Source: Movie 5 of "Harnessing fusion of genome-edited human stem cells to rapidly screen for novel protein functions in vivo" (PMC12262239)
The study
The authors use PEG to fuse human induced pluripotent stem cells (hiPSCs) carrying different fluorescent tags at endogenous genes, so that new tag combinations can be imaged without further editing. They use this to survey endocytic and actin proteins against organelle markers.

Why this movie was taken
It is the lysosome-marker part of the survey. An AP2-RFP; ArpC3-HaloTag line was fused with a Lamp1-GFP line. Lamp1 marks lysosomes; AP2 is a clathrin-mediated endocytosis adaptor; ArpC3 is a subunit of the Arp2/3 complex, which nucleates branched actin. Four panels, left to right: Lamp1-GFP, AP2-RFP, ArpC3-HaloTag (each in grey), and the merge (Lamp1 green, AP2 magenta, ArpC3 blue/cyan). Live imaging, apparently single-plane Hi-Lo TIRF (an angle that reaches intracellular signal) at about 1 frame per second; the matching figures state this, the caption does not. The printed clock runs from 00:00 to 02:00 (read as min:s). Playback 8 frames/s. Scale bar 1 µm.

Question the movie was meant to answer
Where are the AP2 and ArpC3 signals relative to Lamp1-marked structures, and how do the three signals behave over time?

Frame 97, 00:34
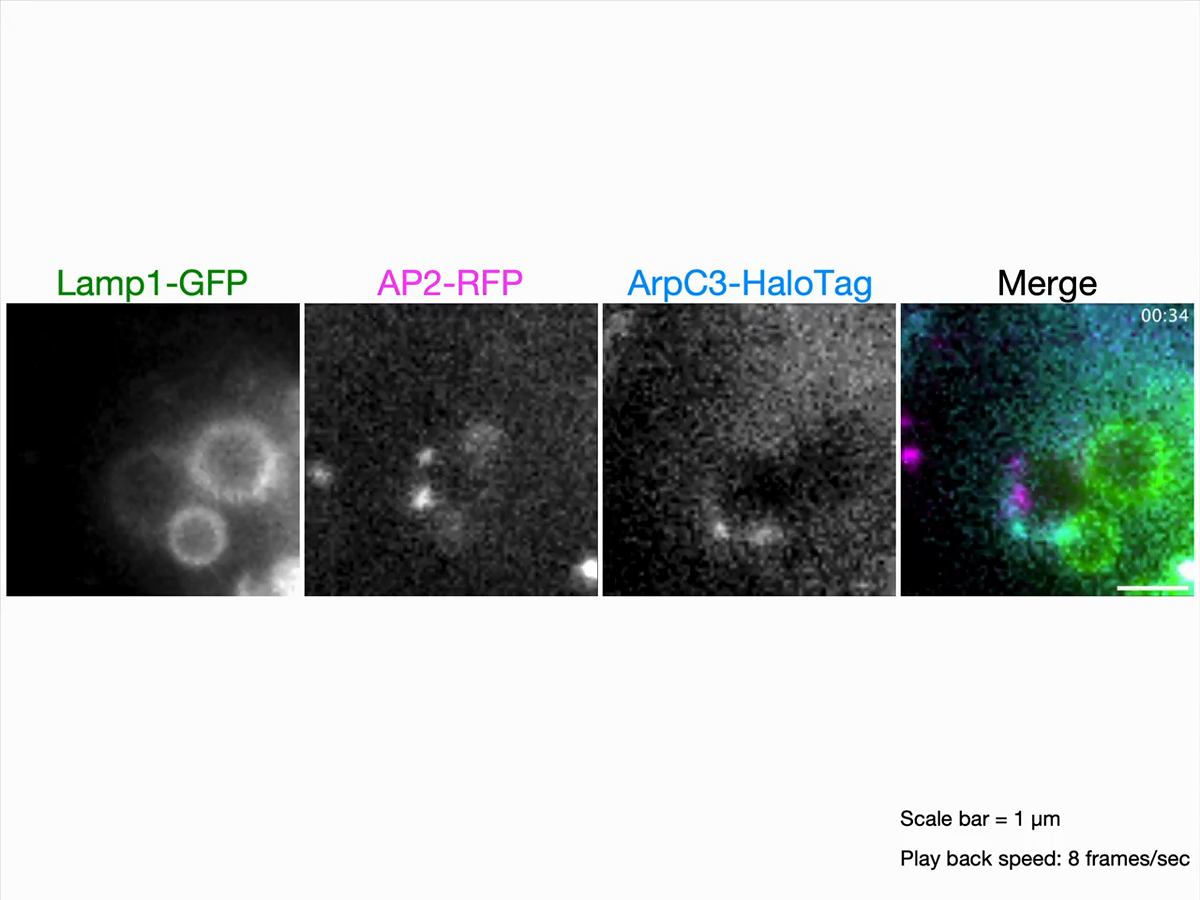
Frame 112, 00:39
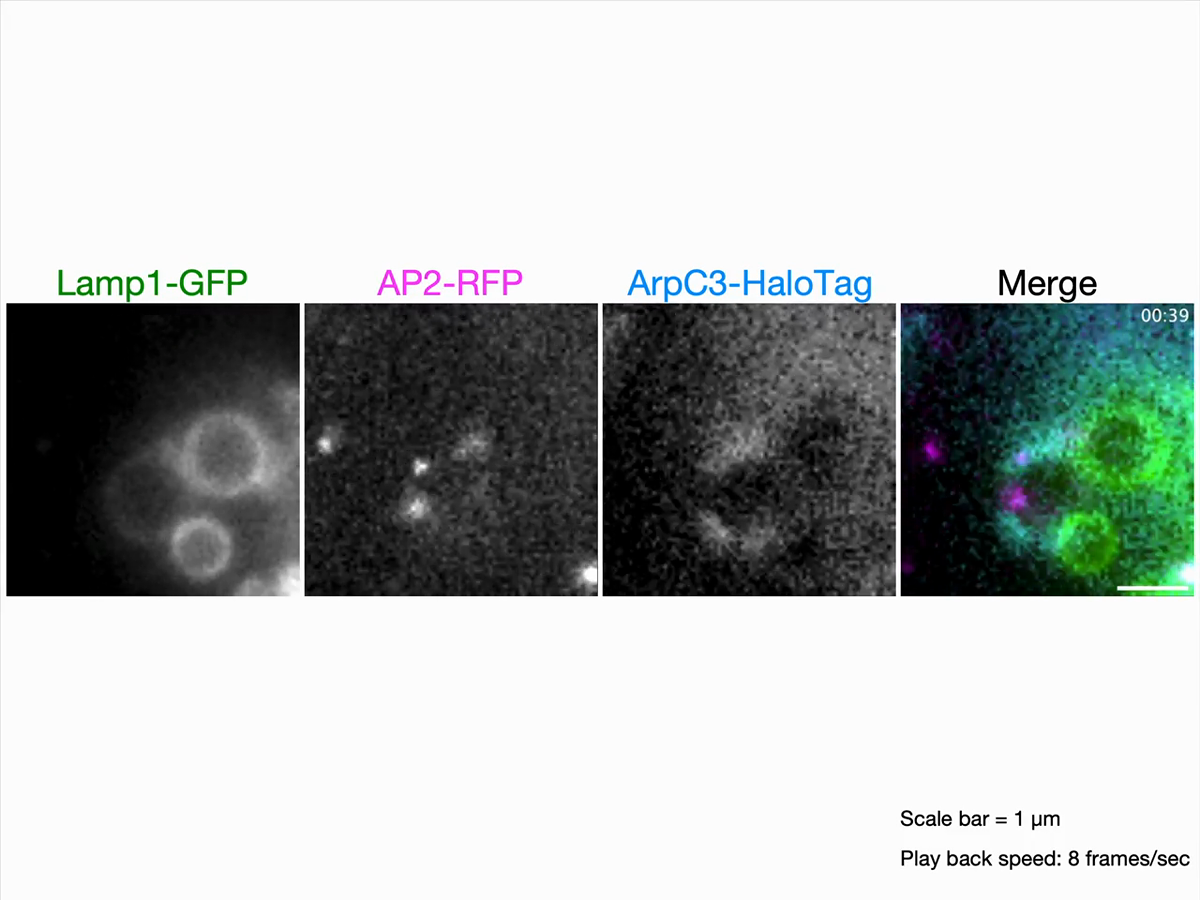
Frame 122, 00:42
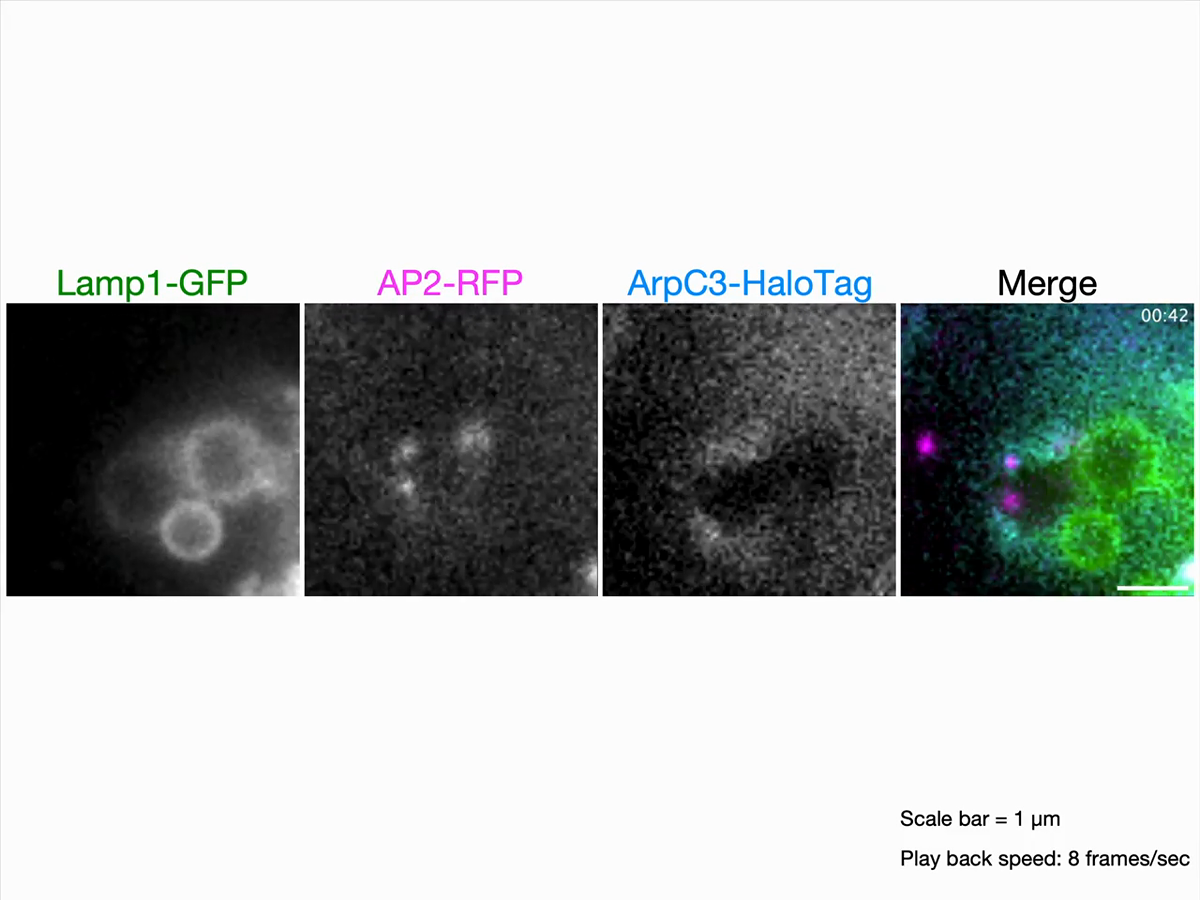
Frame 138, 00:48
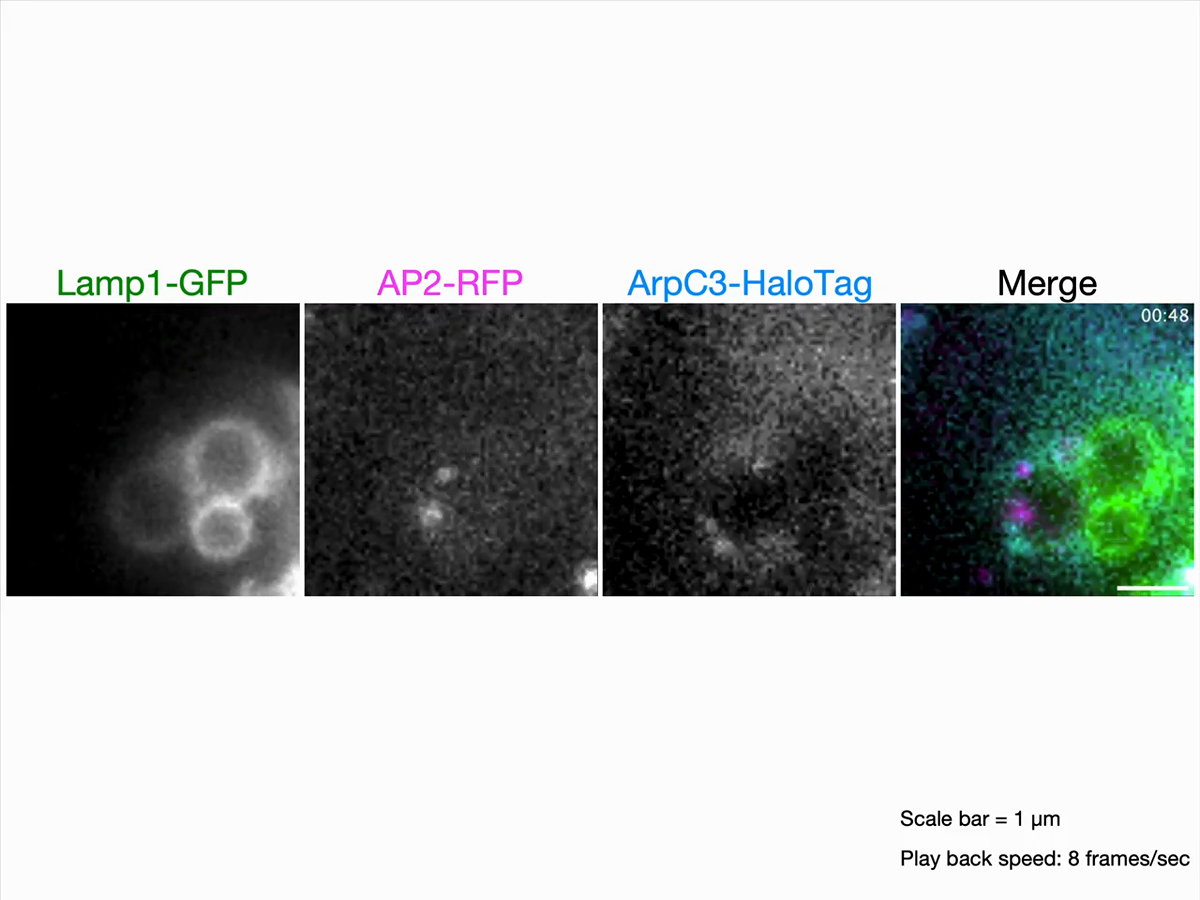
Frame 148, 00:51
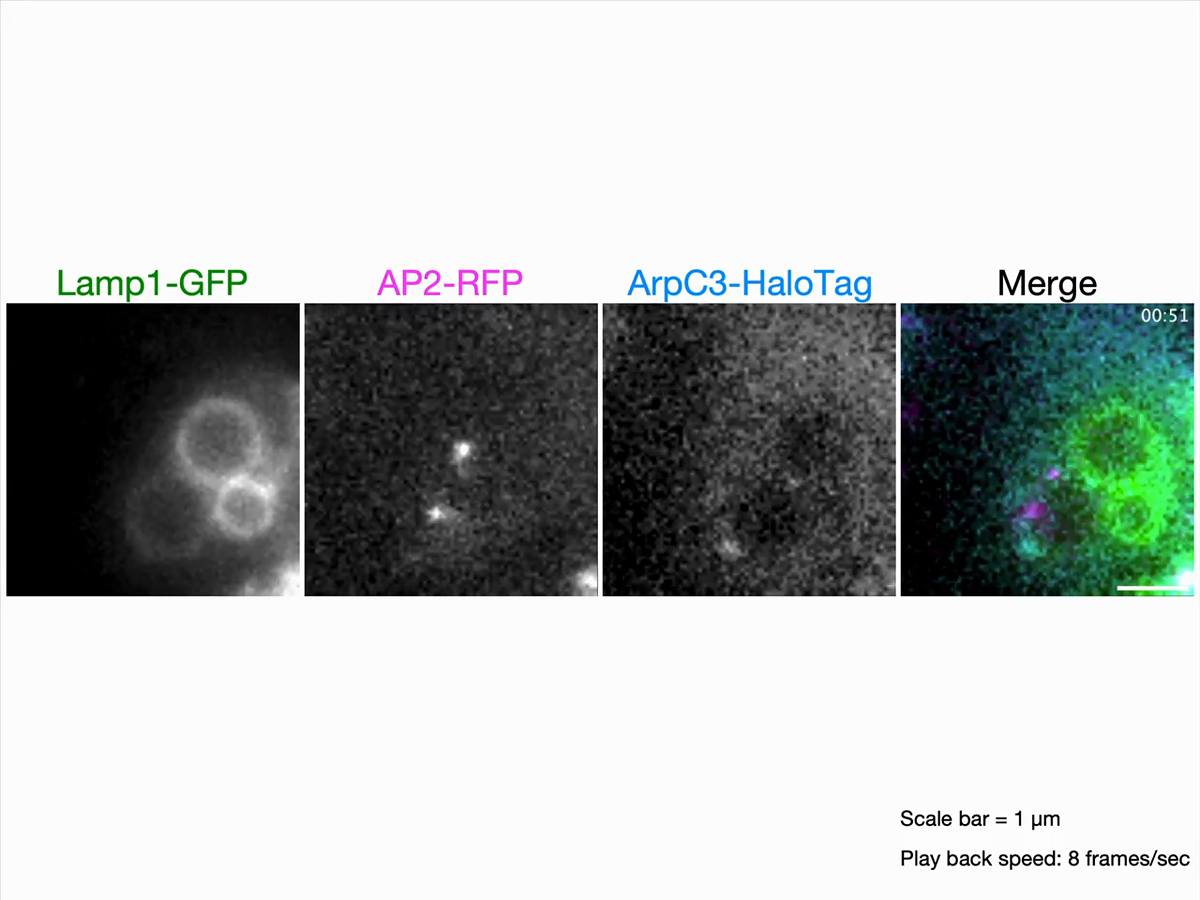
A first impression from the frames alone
A long-lived AP2 coat travels with a low-Lamp1 compartment instead of completing like an ordinary pit. Seen: from about 00:30 to 02:00 one AP2 punctum stays about 0.47 µm from the compartment's centre. It steps with the compartment (00:43-00:46, 00:49-00:51, 01:29-01:35) and not with the touching Lamp1-rich lysosome. Nearby ArpC3 patches come and go without lasting loss of the coat. Known: AP2 normally binds PI(4,5)P2 at the plasma membrane, and clathrin and AP2 have been linked to lysosome reformation. Inference: the coat sits on the organelle or is physically held to it, and may be a stalled or plaque-like coat. It is one coat, followed in one plane.

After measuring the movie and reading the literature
Lasting endocytic protein spot beside a faint lysosome
In one cell, one spot of the endocytic adaptor AP2 stays at the edge of a dim lysosome-marker compartment for at least 92 seconds, but it clearly follows only one of the three moves claimed, and the authors already report such long-lived spots.

The tests that would settle whether this AP2 is on the organelle (3D imaging, a membrane dye, clathrin, lipid probe, EM) cannot be run on this material, and one of the three moves cited for it came out against it.

AP2 is the adaptor that builds clathrin coats at the cell surface, where an ordinary pit lives about a minute. The first reader saw one AP2 spot riding a dim, Lamp1-poor compartment for 90 s. I rebuilt the channels from the video (about 121 real acquisitions) and tracked the spot, the compartment (by its faint Lamp1 ring and, separately, by the hole it leaves in the ArpC3 haze) and the touching bright lysosome.

The spot lasts. It is found in 93 of 93 acquisitions from 28 to 120 s, never below 12.7 times noise, and keeps to the rim: 34.5 ± 5.4 px from the centre of a ring 38-42 px in radius. Its brightness is unrelated to local ArpC3 (r = 0.0).

Co-movement is weaker than claimed. Of three listed moves, one is clear: at 86-95 s the compartment moves about 39 px and the spot 62 px the same general way, while the bright lysosome stays. One (43-46 s) is partial. In one (49-51 s) the compartment moves and the spot does not. In an unlisted window, 40-43 s, the spot moves the opposite way. It also slides about 50 degrees along the rim. Over 4 s, displacements correlate with the compartment (0.51 ring, 0.38 void) and not with the bright lysosome (-0.09); over 1 s they do not. The spot looks confined to the rim or loosely held, not anchored.

Which membrane carries it is untested. It faces the edge of the Lamp1 haze, so a long-lived surface pit or plaque beside the organelle remains possible; plaques lasting minutes are known. 'Stalled' is untested too.

Micrometre values are doubtful. The figures label a similar bar 2 µm, and the pixel pitch agrees with that rather than with the movie's 1 µm; spot widths are mixed.

The source paper has the main point: a third of 36 AP2-lysosome associations lasted the full 2 min and were called long-lived. Figures 3C and 4C show this scene's first 20 s, with arrows on other spots. AP2 on LAMP1 organelles is known elsewhere. What is left is one loosely co-moving punctum in one cell, of low interest as it stands.

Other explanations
1. Long-lived surface pit or plaque next to the compartment (about 28%). For: the spot faces the edge of the Lamp1 haze; AP2 is classically a surface adaptor; the Lamp1 haze edge shifts right about 15-17 px at 84-93 s; the missed move fits. Against: the ArpC3 haze edge does not shift clearly; a substrate-attached plaque should not travel 62 px. The Lamp1 edge is partly the organelle's own rim, so the test is not decisive.
2. Successive AP2 vesicles or pits read as one (about 10%). For: 1 frame/s, neighbouring puncta before 48 s. Against: no gap, SNR never below 12.7.
3. Local push of everything around the compartment (about 7%). For: another AP2 spot near the compartment goes from (154,139) at 86 s to (164,173) at 93 s (identity not certain), and by eye an ArpC3 patch shifts too. Whole-frame drift is excluded by the bright lysosome and corner blob.
'Stalled coat' is not testable here: no clathrin, dynamin or scission readout.

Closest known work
Nearest, PMC12262239 (opened): same movie, and the long-lived AP2-lysosome class; that class was counted on dextran lysosomes in an unfused line and no co-motion is described. LEFT AS NEW: one punctum that shares one large move with a dim Lamp1 compartment and slides along its rim (n = 1).
PMC7773396 (opened, passages): PI(4,5)P2, AP-2 and clathrin on LAMP1+ autolysosomes, increased without INPP5K; no tracking of single coats in the passages read.
PMC2731173 (opened, passages): coated pits about 60 s, plaques 271 ± 141 s at the adherent surface; explains a >90 s AP2 spot without a lysosome.
PMC6697732 (abstract only): WHAMM and actin on PI(4,5)P2 autolysosomes.

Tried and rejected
First tracker (14 px cap) lost the punctum at 90 s; a 20 px cap followed it. Correlation at 1 s lag: null for both compartment trackers; at 2 s: ring marginal, void null; both null without the jump. The two compartment trackers (faint ring, score only about 0.21-0.38; void) differ by up to about 20 px, so single-second steps are near their limit and null short-lag results are weak evidence. Haze-edge test for a moving cell border: ambiguous. AP2-ArpC3 intensity coupling: none. Literature searches found no closer live AP2-on-lysosome tracking.

